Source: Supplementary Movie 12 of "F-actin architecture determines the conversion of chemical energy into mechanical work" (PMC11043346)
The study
There are no cells. The authors enclose purified actin and skeletal muscle myosin II in lipid-covered water-in-oil droplets, add proteins that change how actin filaments are organised, and film network behaviour and ATP use together.

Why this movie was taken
It compares two actin-severing proteins. Columns, left to right: regular actin (no severing protein), gelsolin (56 nM; it severs and caps filaments), cofilin (the movie caption says 0.4 µM, the main text 6 µM). Actin is 6 µM and myosin 50 nM. Top row: actin (red, rhodamine-actin) and myosin (green; overlap with red looks yellow). Bottom row: NADH fluorescence (white) of the same droplets. In the coupled enzyme assay one NADH is oxidised, losing its fluorescence, for each ATP consumed, so NADH signal is the readout of ATP use. Spinning-disk confocal images of actin and myosin at the droplet mid-plane; printed clock 0 to 17 min, 18 frames, about 1 min apart. Scale bars 10 µm.

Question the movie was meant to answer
How does each severing protein affect the distribution and movement of actin and myosin, and the NADH signal, over time?

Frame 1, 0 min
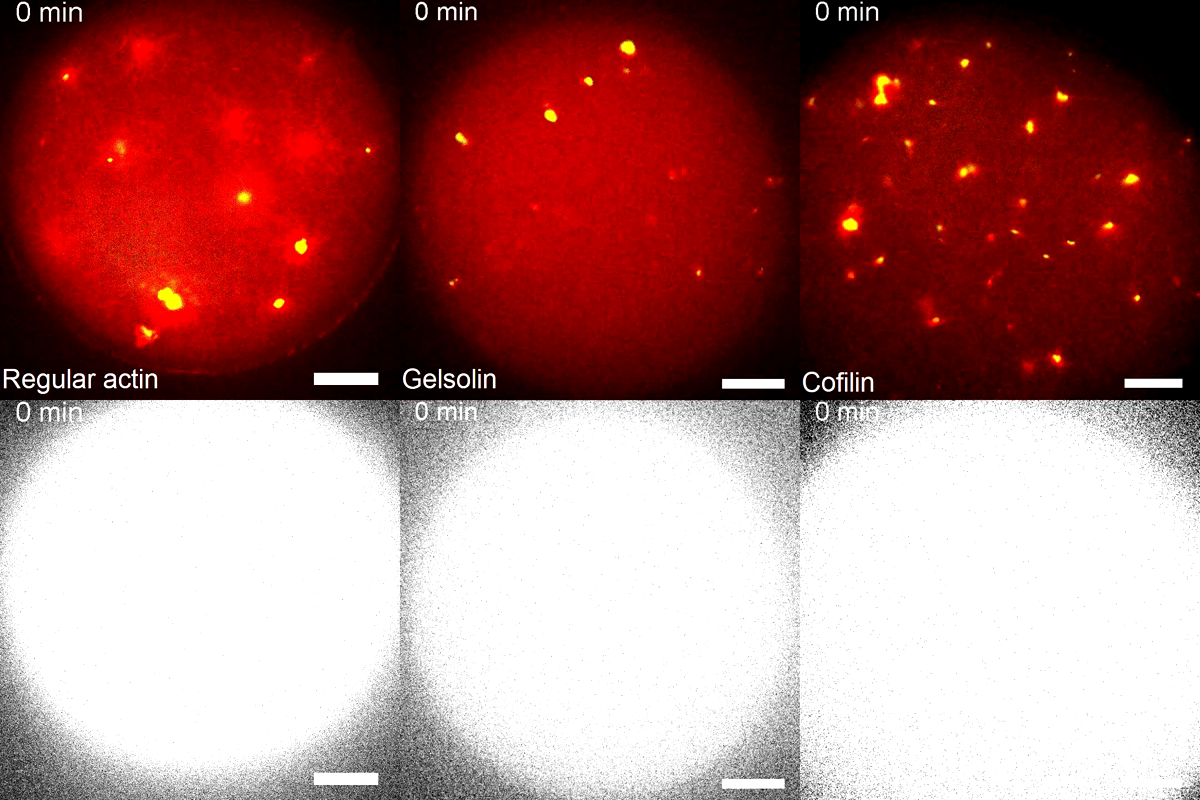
Each droplet is a minimal contractile system: actin filaments, skeletal myosin II that assembles into multi-headed bipolar filaments, and an ATP supply sealed behind lipid. Myosin heads hydrolyse ATP as they pull on actin. Where filaments are long and connected enough, those pulls add up and gather actin and motors into clusters. Gelsolin severs filaments and caps their barbed ends, leaving short, stable pieces; cofilin severs them and, in other work, speeds disassembly at pointed ends. The experiment asks whether shortening the tracks changes how force spreads and how fast ATP is spent.

Myosin is already gathered into actin-rich foci in all three droplets, so clustering began between mixing and the first frame. Foci alone do not prove contraction: the paper's blebbistatin droplet, whose motors are inhibited, also starts with scattered myosin foci. Regular actin holds several foci, some large, with hazy actin patches around or beyond them that suggest network still attached or lying out of focus. With gelsolin, foci are few and compact in an almost even actin background, as expected if short filaments transmit little tension. With cofilin, many small foci are scattered through the droplet, through contraction broken into local patches or simply because motor filaments aggregated there. NADH saturates the display in every droplet, so fuel is plentiful, but early differences in ATP use would be hidden.

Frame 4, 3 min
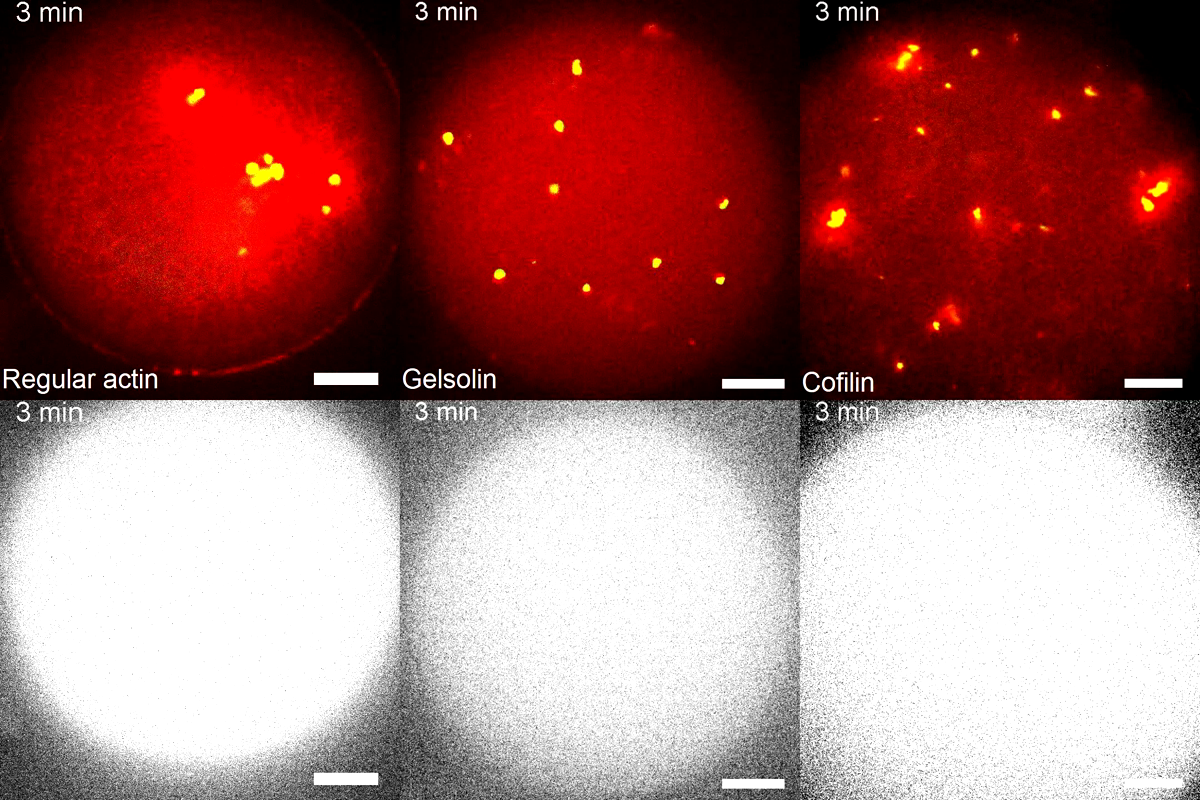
The regular-actin network contracts as one connected body. Between 1 and 2 min its actin condenses into a dense off-centre cloud, and by 3 min several foci touch inside it, while one outlying focus has closed from about 25 to 16 µm from the main group in a minute. This supports the earlier idea that the haze was attached network: filaments long enough to link distant foci let motors pull them together. A thin actin rim lines the lipid already at 1 min, and the paper's myosin-free actin droplet has one too, so it need not be a remnant of the contraction.

With gelsolin, compact foci shift position every minute but stay separate, and actin remains even. Short filaments probably leave them untethered, so they drift; more are now in the focal plane, so "few" at the start was partly sampling. Cofilin gives an intermediate pattern. Most rearrangement comes in the first minute or two, when small foci become fewer and larger clusters gain actin halos. Two foci near the boundary approach each other from about 9 to 3 µm, so contraction still works over short distances; other clusters mostly hold their places.

NADH has begun to fall visibly with gelsolin, only slightly with cofilin, while regular actin remains saturated. Gelsolin may speed ATP use, perhaps because lightly loaded heads cycle faster, but a lower starting signal could also explain this.

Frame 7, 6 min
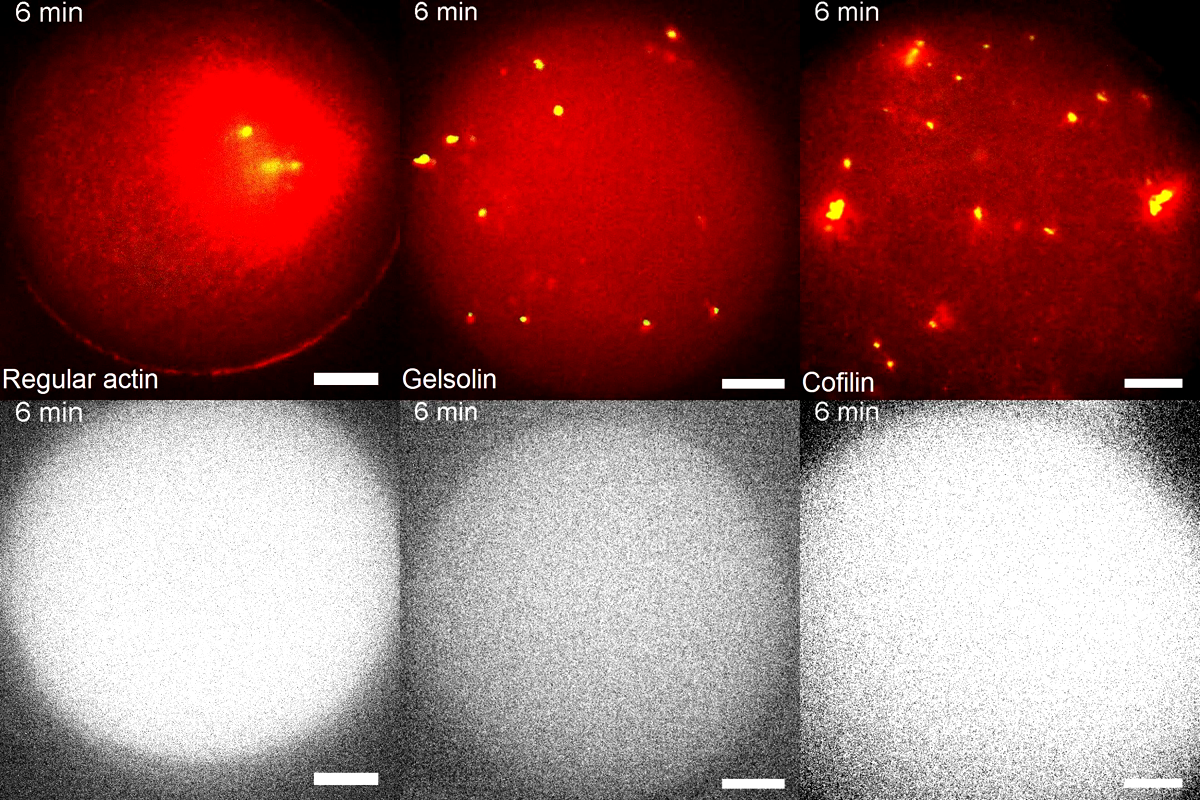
With regular actin, the network keeps pulling its motors inward. The irregular actin cloud rounds up without shrinking further, and the outlying myosin focus moves from 16 to about 7 µm from the main group, roughly 3 µm each minute. The group of touching foci seen at 4 min becomes a diffuse core by 5 to 6 min, but the outlying focus and brighter spots within the core still stand out, so gathering is not finished. The foci have probably merged or been carried out of the focal plane. The actin rim stays at the lipid.

Gelsolin foci still change place each minute without clear merging. By 6 min about seven of the ten in focus lie in the outer third of the droplet radius, where an even scatter would put about half, so this is no firm sign of attraction to the edge. Most cofilin clusters now move less than a micrometre per minute, but the pair near the boundary closes its last 3 µm and joins by 6 min. Local contraction is thus ending rather than absent, with the patches probably held in residual network.

NADH falls steadily with gelsolin to light grey, showing that ATP is spent without large-scale contraction. It is only now dropping below saturation with regular actin and declines slightly with cofilin. Gelsolin's continuing fall fits brisk turnover, but saturation elsewhere still prevents comparing rates.

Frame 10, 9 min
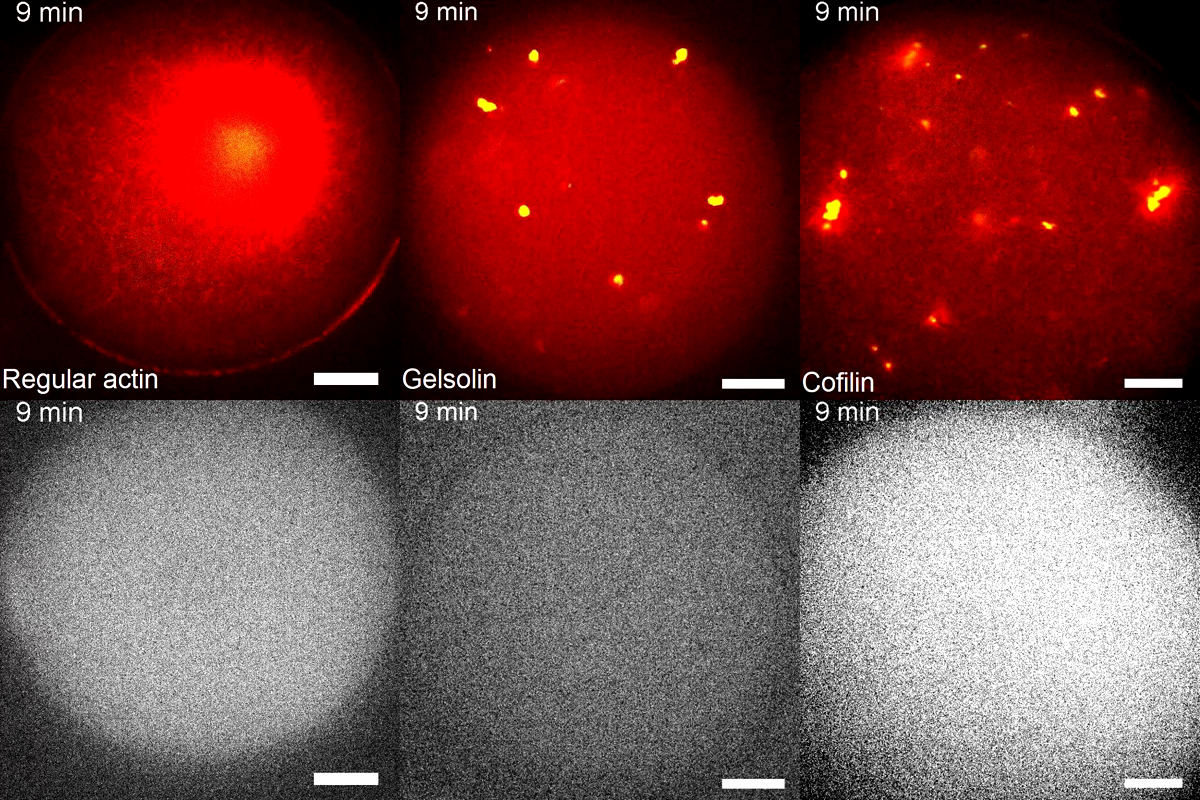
With regular actin, visible contraction comes to an end but ATP use continues. One separate myosin focus is still visible beside the centre at 7 min; by 8 min a single diffuse myosin core remains inside a nearly round actin cloud, and the actin outside it thins until about 9 min. NADH meanwhile falls from near saturation to mid-grey, so the motors probably keep cycling against a mass that can shrink little further. This steep fall weakens my case for uniquely brisk turnover with gelsolin, whose earlier dimming may partly reflect a lower starting signal.

With gelsolin, foci keep moving and appear both near the edge and in the interior, as free bodies would. Several now look larger or paired, so some may have joined, though focal drift prevents certainty. NADH has fallen to dark grey but the droplet is still brighter than its surroundings, so ATP use can still be read.

Cofilin clusters stay anchored. Between 6 and 7 min a central focus loses most of its myosin signal while its actin patch stays equally bright, through motor release or movement out of focus. NADH drops modestly, but its harsher contrast prevents comparing rates.

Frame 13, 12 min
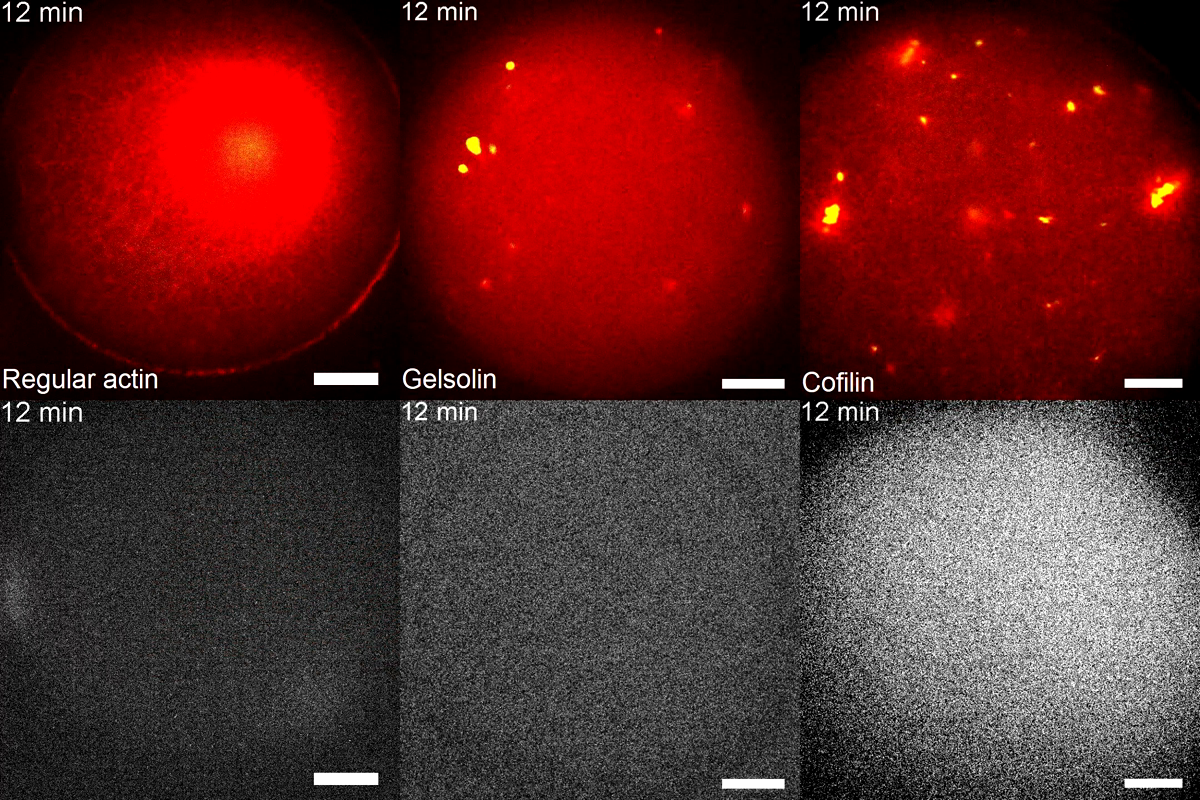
With regular actin, the motors use up most of the remaining NADH signal while the contracted mass hardly changes shape. NADH falls by nearly equal steps each minute, from mid-grey to almost background by 12 min, so ATP use is now clearly separated from visible contraction. The even steps suggest that motor activity, not fuel, sets the pace. Myosin is concentrated in the mass, yet NADH dims across the whole droplet, probably because small molecules diffuse through it within seconds.

With gelsolin, NADH keeps falling to 10 min and levels off near background at about 11 min, after which ATP use can no longer be read. Foci move as before, which could be passive drift or motor activity on remaining ATP. None of the bright ones lies in the central part of the droplet at 10 min, and by 12 min few remain in the focal plane.

Cofilin clusters stay anchored. One lower cluster loses its myosin and becomes a diffuse actin patch, while small foci elsewhere brighten or appear at 11 to 12 min. Losses and gains together favour slow movement through the focal plane, though motor release remains possible. NADH drops further to grainy grey but remains clearly visible, so ATP consumption continues in these stalled patches.

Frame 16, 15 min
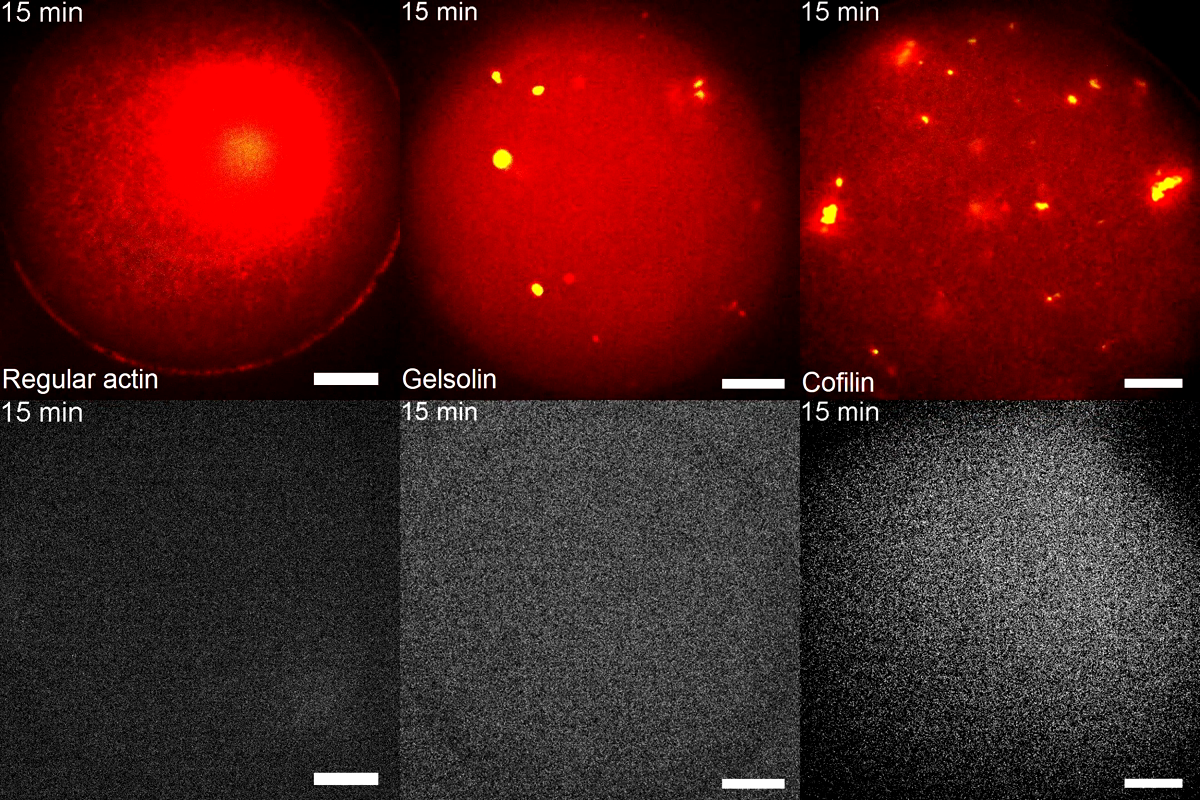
The cofilin motors keep spending ATP without visible contraction, the same separation seen earlier with regular actin. NADH falls by nearly equal steps each minute to a sparse, dim signal by 15 min, while most clusters hold their places and shapes. Myosin is probably cycling against actin it can no longer pull in. The lower actin patch that lost its myosin fades further, consistent with local disassembly or slow movement out of focus; a small focus elsewhere in the lower part of the droplet grows brighter, which fits movement in depth.

With gelsolin, foci still change place each minute. The group near one edge appears as closely joined foci at 13 min, and a round focus about 3 µm wide lies nearby at 15 min. Merging is possible, but a round focus almost as large was there at 10 to 11 min, so the same body may have left the focal plane and returned. NADH stays flat at background.

The regular-actin mass neither relaxes nor shrinks as the last NADH signal disappears by 13 min. In the usual coupled assay ATP is regenerated, so loss of NADH ends the readout without proving that ATP is gone; active motors or ATP-free rigor binding could both hold the mass together.

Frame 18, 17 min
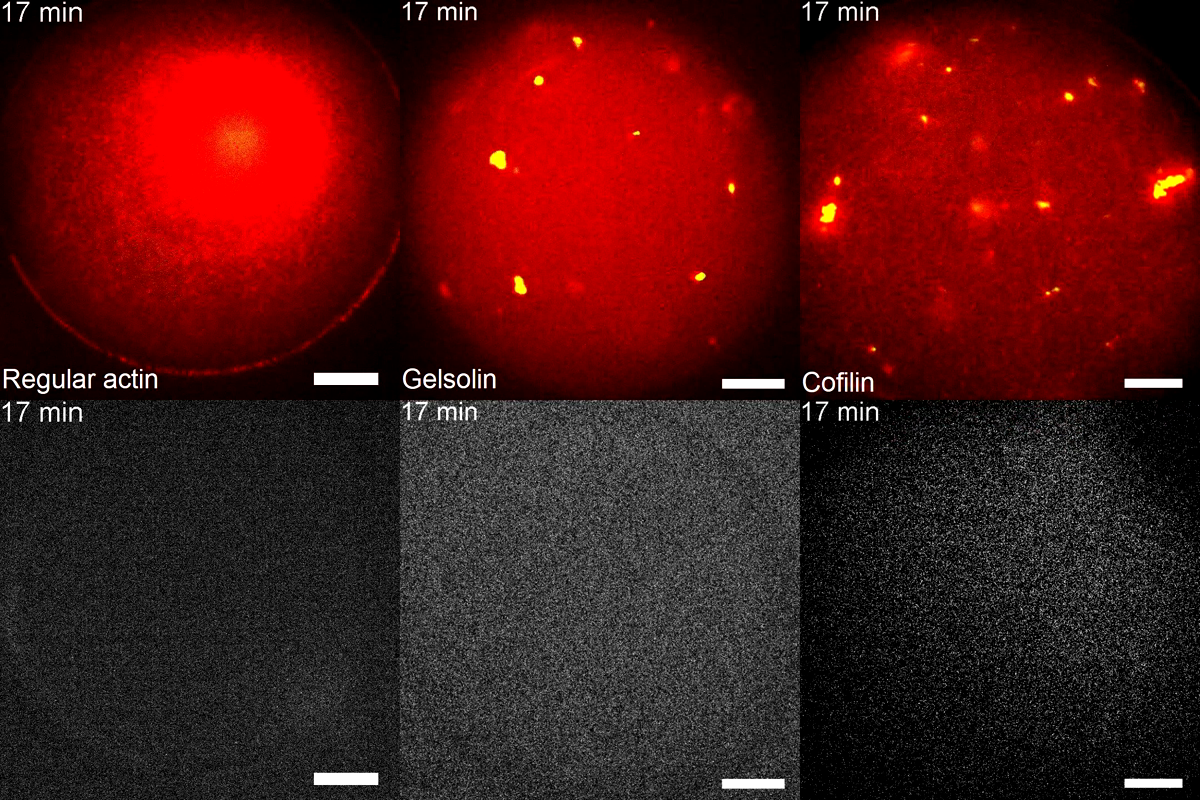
The cofilin motors are still spending ATP at the end of the movie. NADH falls again at 16 and 17 min, but the droplet remains faintly brighter than the dark area outside it, so the readout is nearly, not fully, exhausted. The clusters hold their places. In the last minute the upper one near the boundary loses most of its myosin signal and leaves an actin haze, while another focus at the rim brightens. A small shift in depth could do both, and with no later frame the loss may not last.

With gelsolin, the foci still change place each minute although NADH is flat. Two neighbouring foci at 16 min are replaced by one elongated focus at 17 min, and the large round focus becomes lobed. Both fit untethered foci colliding and sticking without rounding up, though rotation or drift in depth remains possible.

The regular-actin mass keeps its size and shape, with no relaxation, and shifts only about 1 µm inside its droplet. Across these single droplets, severing changes how far contraction spreads, yet NADH is consumed in all three. It bottoms out at about 11 min with gelsolin and 13 min with regular actin, and not quite by 17 min with cofilin. Display contrast alters apparent slopes but not when NADH runs out. The times therefore hint at slower average ATP use with cofilin, if all three droplets began with the same NADH at a similar time after mixing.

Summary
Each droplet is a minimal contractile system in which myosin II filaments spend ATP pulling on actin, and filament length and connection decide how far the pull spreads. All three begin with myosin foci. With regular actin, long-range pulling condenses the network by 2–3 min into an off-centre actin mass; the last outlying foci close in at about 3 µm per minute and join a single myosin core by 8 min, after which the mass hardly changes. With gelsolin, actin stays almost even and compact foci change place every minute through 17 min, as expected if short filaments leave them untethered. With cofilin, small foci become fewer within the first minute or two and neighbouring ones draw together locally (one pair from 9 to 3 µm by 3 min, joined by 6 min); then clusters move less than a micrometre per minute, probably anchored in residual network. NADH falls in all three droplets: it reaches background at about 11 min with gelsolin and 13 min with regular actin, and remains faintly visible at 17 min with cofilin. ATP consumption therefore continues without whole-network contraction.

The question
The movie answers the structural part clearly: regular actin gathers actin and myosin into one off-centre mass (0 against 6 and 9 min), gelsolin gives mobile foci in dispersed actin (6, 9, 15 and 17 min), and cofilin gives nearly stationary local clusters (6 to 17 min). It answers the NADH part only partly. Early saturation and different display contrast prevent comparing slopes, but the time at which NADH runs out does not depend on contrast, and its order is gelsolin, regular actin, cofilin. The 2 min between the first two may be droplet variation or unequal starts; cofilin's delay is larger, but there is one droplet each. The paper's control movies support reading the fall as mainly motor work: droplets with actin alone or with blebbistatin still keep bright NADH at 20 min, and 25 nM myosin takes about 19 min to exhaust it against 13 min at 50 nM. They also argue against bleaching as the main cause, although cofilin could raise actin's own ATP use. The cofilin dose is uncertain: 0.4 or 6 µM changes how strongly severing should be expected.

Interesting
1. The gelsolin foci travel micrometres per minute, with no clear slowing after NADH reaches background. Objects 1–2 µm wide can diffuse that far in watery fluid, so passive drift is likely; my confidence is moderate. Fast three-dimensional tracking of gelsolin droplets with and without blebbistatin would test it.

2. Several cofilin clusters lose myosin but keep an actin haze (a central one between 6 and 7 min, a lower one by 12 min), while other foci gain myosin from 11 min on. Simultaneous gains and losses favour slow movement in depth over motor release; confidence is moderate. Z-stacks and photobleaching recovery of labelled myosin would separate these.

3. The regular-actin mass keeps its shape from 9 to 17 min while NADH disappears. Steady actin turnover with inward flow, as in contracting egg-extract droplets (PMC7173961), stalled cycling motors or, late on, rigor binding could each maintain it. The stable shape is certain; its cause is not. In the paper's phalloidin movie, stabilised actin contracts into a lasting mass while NADH stays bright, so contraction and ATP use can separate in the other direction too, and filament turnover may help motors keep cycling. Photobleached marks in actin, late addition of a motor inhibitor, and fresh ATP supplied by uncaging would distinguish the explanations.

